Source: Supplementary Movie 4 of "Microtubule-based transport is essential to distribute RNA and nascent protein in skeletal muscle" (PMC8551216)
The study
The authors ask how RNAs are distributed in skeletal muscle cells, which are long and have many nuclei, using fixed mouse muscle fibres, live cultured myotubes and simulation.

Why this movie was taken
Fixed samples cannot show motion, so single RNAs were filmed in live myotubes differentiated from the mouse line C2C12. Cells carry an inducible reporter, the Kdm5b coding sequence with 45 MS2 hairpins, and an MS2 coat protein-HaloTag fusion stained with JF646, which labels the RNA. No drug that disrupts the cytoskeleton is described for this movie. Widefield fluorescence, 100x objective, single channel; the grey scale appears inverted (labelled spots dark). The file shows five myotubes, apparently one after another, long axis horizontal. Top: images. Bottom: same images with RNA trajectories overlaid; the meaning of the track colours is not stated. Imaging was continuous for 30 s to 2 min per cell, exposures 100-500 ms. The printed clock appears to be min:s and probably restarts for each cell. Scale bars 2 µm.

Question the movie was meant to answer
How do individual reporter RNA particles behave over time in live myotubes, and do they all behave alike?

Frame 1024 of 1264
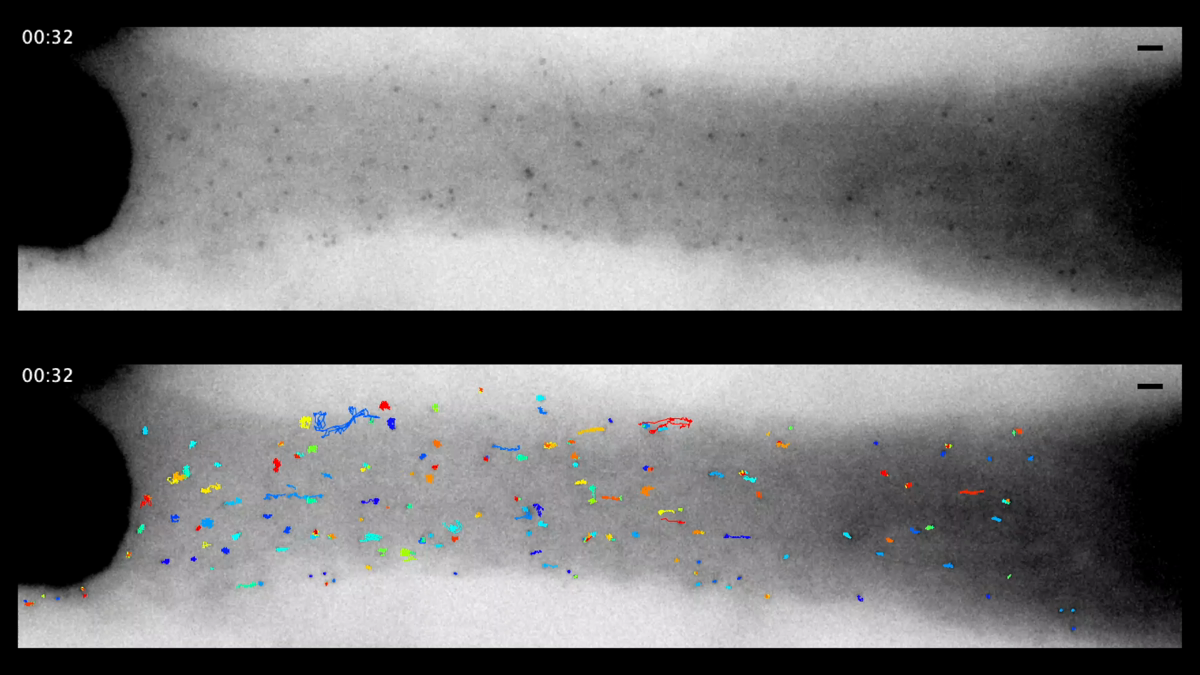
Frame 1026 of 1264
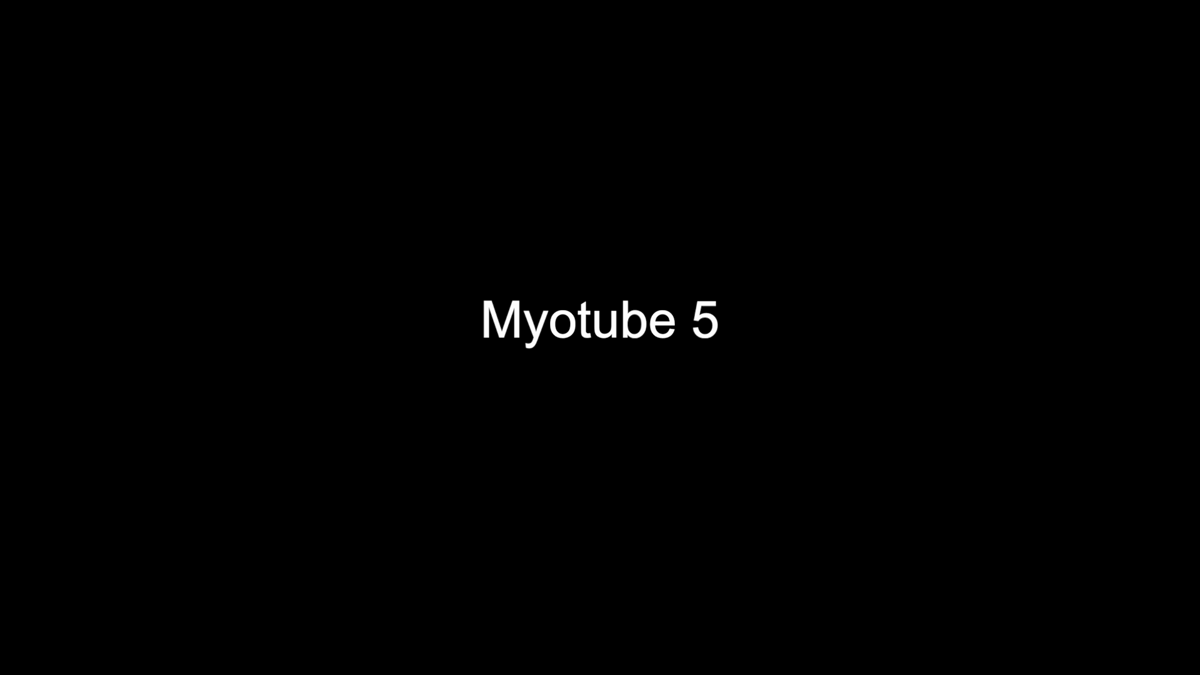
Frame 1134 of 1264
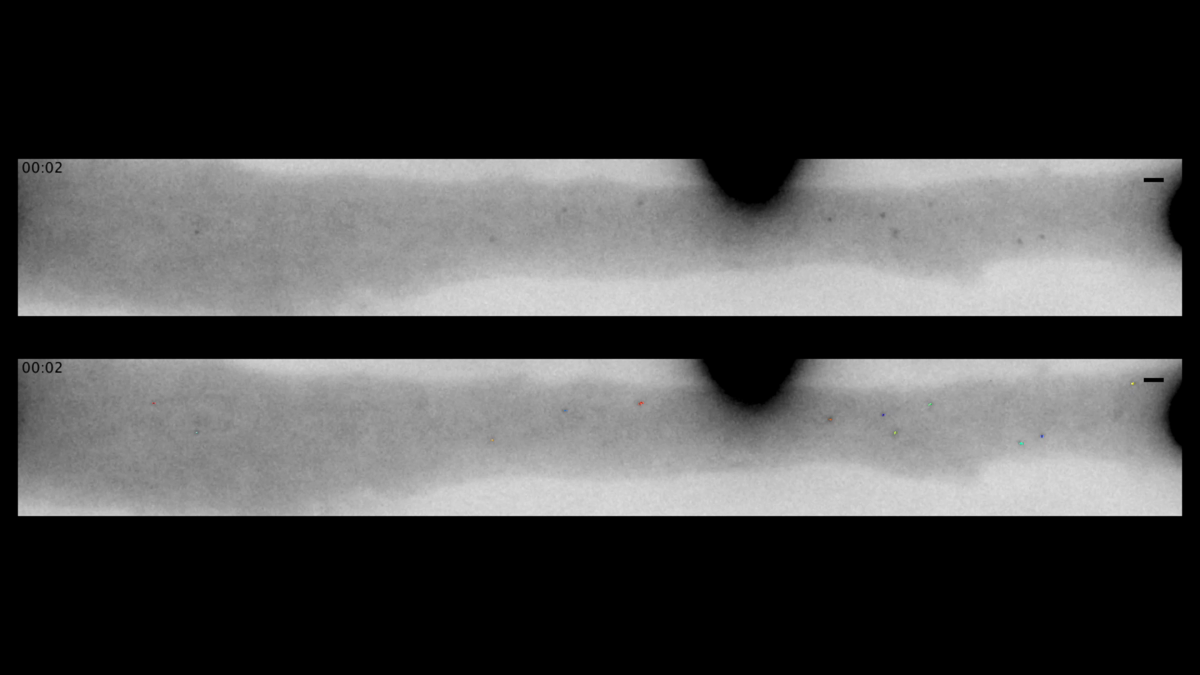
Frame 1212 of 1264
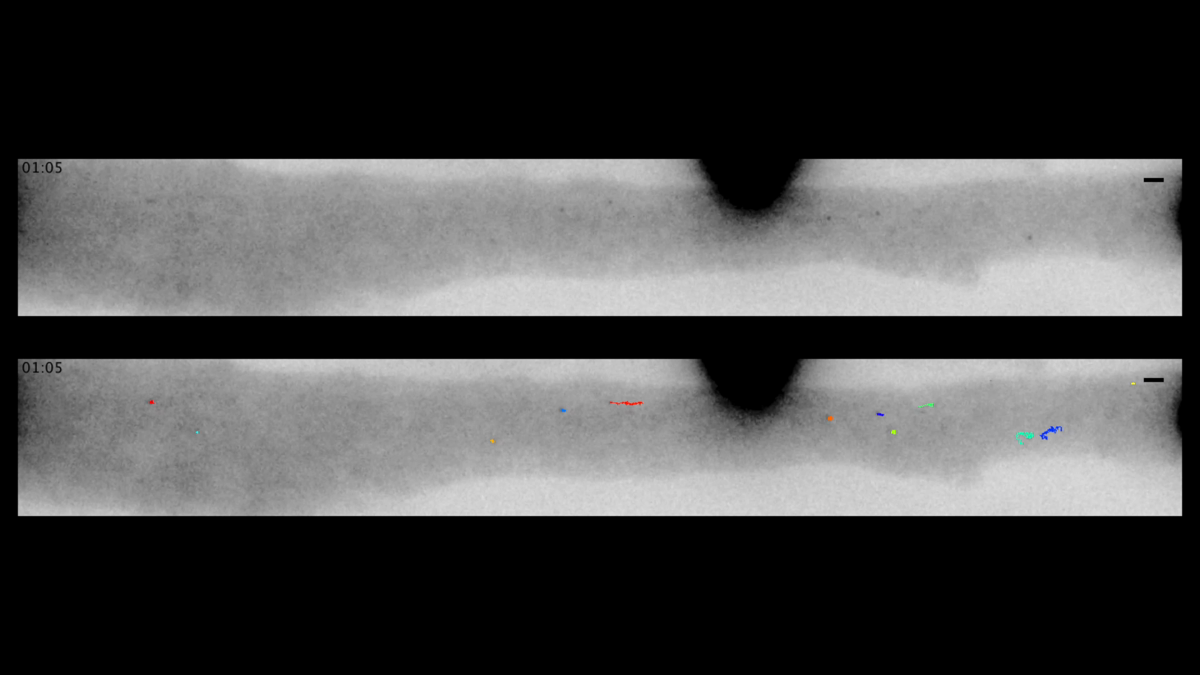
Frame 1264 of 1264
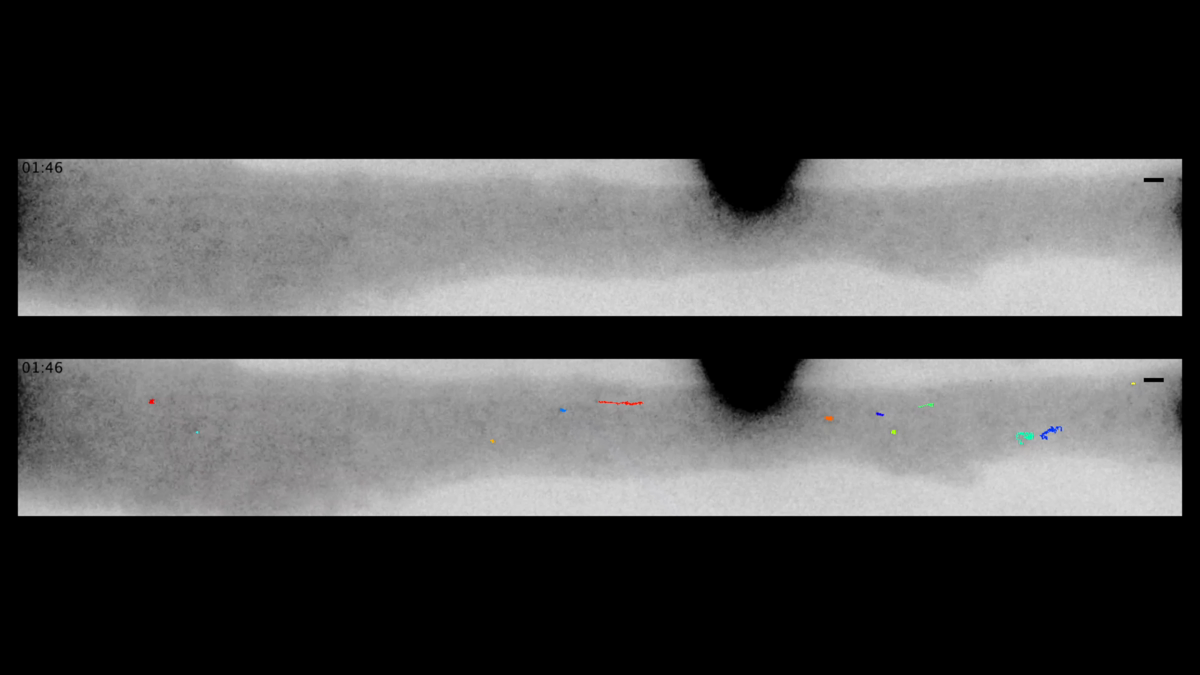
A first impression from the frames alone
Unidirectional crawl of about 4 µm with pauses, without a clear reversal. Seen: this sparse RNA moves lengthwise away from the marginal body by about 4 µm over roughly a minute and a half, slowing and resuming, with no evident return, while most other RNAs in the cell stay knotted. Established: processive kinesin and dynein usually move at several tenths of a µm/s or more, so an average near 0.05 µm/s is slow unless pauses dominate. Inference: frequent motor detachment, an opposing tether, or carriage by a slowly moving structure could explain it. The authors appear to use this RNA as an example of crawling, so the category is not new, but the mechanism is open.

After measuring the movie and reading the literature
One RNA glides slowly along a muscle cell
One labelled RNA in a cultured muscle cell moved about four micrometres in one direction over about a minute and a half, slowing and resuming but never reaching the usual transport speed at the resolution of the film; the paper already shows what appears to be this same RNA as its example of "crawling".

The first reader saw an RNA in myotube 5 creep away from the dark body at the cell margin. It is there: one RNA, in one cell, in one recording. In the unannotated panel the spot traces a clean diagonal in a kymograph, is well above background in 44 of 44 kept frames, and travels 4.4 µm lengthwise with almost no sideways shift. Edges and texture stay within 0.01 µm and eight non-mobile spots within 0.5 µm; six of these eight lean the same way, so a tenth of the travel at most could be shared drift.

The motion is one-way within noise. Median-filtered retreats never exceed 0.1 µm, and displacement grows almost ballistically (exponent 1.89).

Is it truly slow, or averaged down by pauses? Supplementary Movie 6 has a "Crawling" example that superimposes on this track with no time offset and a 0.10 µm residual, so I infer it is the same RNA, seen every 0.68 s. Its speed changes: 0.03 µm/s at 34-56 s, 0.10 at 56-71 s, nearly stopped at 71-78.5 s, beyond what noise on a constant speed gives. Yet the fast phase stays several times below the paper's 0.63 µm/s processive median. Simulated runs of 0.2 µm or more at that speed do not fit. For 0.1-µm runs the evidence conflicts: the largest observed step is too small, but the displacement variance matches. So long fast runs diluted by pauses are unlikely; very short bursts remain possible. A hindered or opposed motor and a slow carrier are both untested.

The phenomenon is the paper's own. It names the class, gives median 0.11 µm/s and maximum distance 4 µm, shows an example of this shape and length in Fig. 8E, and reports no directed motion after nocodazole. My tracker could not confirm that last point: it flagged 7 of 278 nocodazole tracks and 44 of 928 untreated ones, with edge errors in both. Outside RNA, adenovirus particles show microtubule-dependent "fast drifts" of 0.02-0.4 µm/s beside faster runs.

One point may interest specialists. A track counts as processive if it runs more than 1 µm without backtracking. At 0.05 µm/s, steps are smaller than localisation error, so a steady glide would nearly always fail. This RNA passes when sampled at 1.4 s or coarser (1.8 µm), but not at 0.68 s (0.58 µm), where a steady mover at its peak speed would often have passed. The original tracks are needed, and the point rests on one particle.

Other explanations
1) Stage or cell drift: edges and texture 0.01 µm or less, 8 non-mobile spots 0.5 µm or less, versus 4.4 µm. Against it; but 6 of 8 share the direction, so a small common component is possible. About 2%. 2) Chance diffusion: exponent 1.89 and no reversal beyond noise. About 1%. 3) Tracking switch between spots: continuous kymograph and matching tracks in two renderings, which come from one recording. About 2%. 4) Ordinary fast runs of 0.2 µm or more diluted by pauses: fails on both step size and variance. About 5%. 5) Fast bursts of about 0.1 µm or less from frequent detachment or an opposing tether: not excluded; step size disfavours 0.1 µm, variance favours it. 6) Local slow carrier: untested; the spot at x=546 moved 0.34 µm in the same direction, so any carrier is local.

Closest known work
Nearest: PMC8551216 (source, opened): same particle, class, distance and slow speed. Left as new: only the finer speed analysis of one track. Nearest outside it: PMC3185697 (opened, passages): adenovirus shows microtubule-dependent directed motion 0.2-2 µm/s and unipolar 'fast drifts' 0.02-0.4 µm/s over 0.05-2.5 µm, the drifts not reduced by dynactin interference. Same: slow one-way motion beside fast runs; differs: virus, other cells, shorter distance. PMC6579510 (opened, passages): mitochondria in zebrafish axons have a slow state, but 0.36-0.42 µm/s for about 0.45 s. PMC10256740 (opened, passages): MBNL granules 0.84-1.1 µm/s in neurons, mostly anchored in C2C12 myoblasts. PMC4342582 (opened, passages): no RNA speed found in the hits. PMC8594469 (abstract only): KIF1C carries single mRNAs rapidly.

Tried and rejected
Drift, chance diffusion and constant speed: rejected. Stop-and-go at 0.63 µm/s with runs of 0.2 µm or more: rejected as unlikely; with 0.1 µm runs: mixed evidence, kept open. Segmentation of the 2.4-s Movie 4 trace gave nearly uniform speeds (0.043-0.050, then 0.025 µm/s) and did not show the pauses; they appear in the 0.68-s Movie 6 trace. Nocodazole comparison: recovers the known crawler (1.83 µm in 51 s) but flags edges in both conditions, so unresolved. Movie 5 (no reporter) was only viewed as a sheet, not measured. The correlation of 0.999 between Movies 4 and 6 is weak alone because both curves rise steadily; shared bends, same start and a 0.10 µm residual carry the identification. Literature searches covered only openly licensed titles and abstracts.

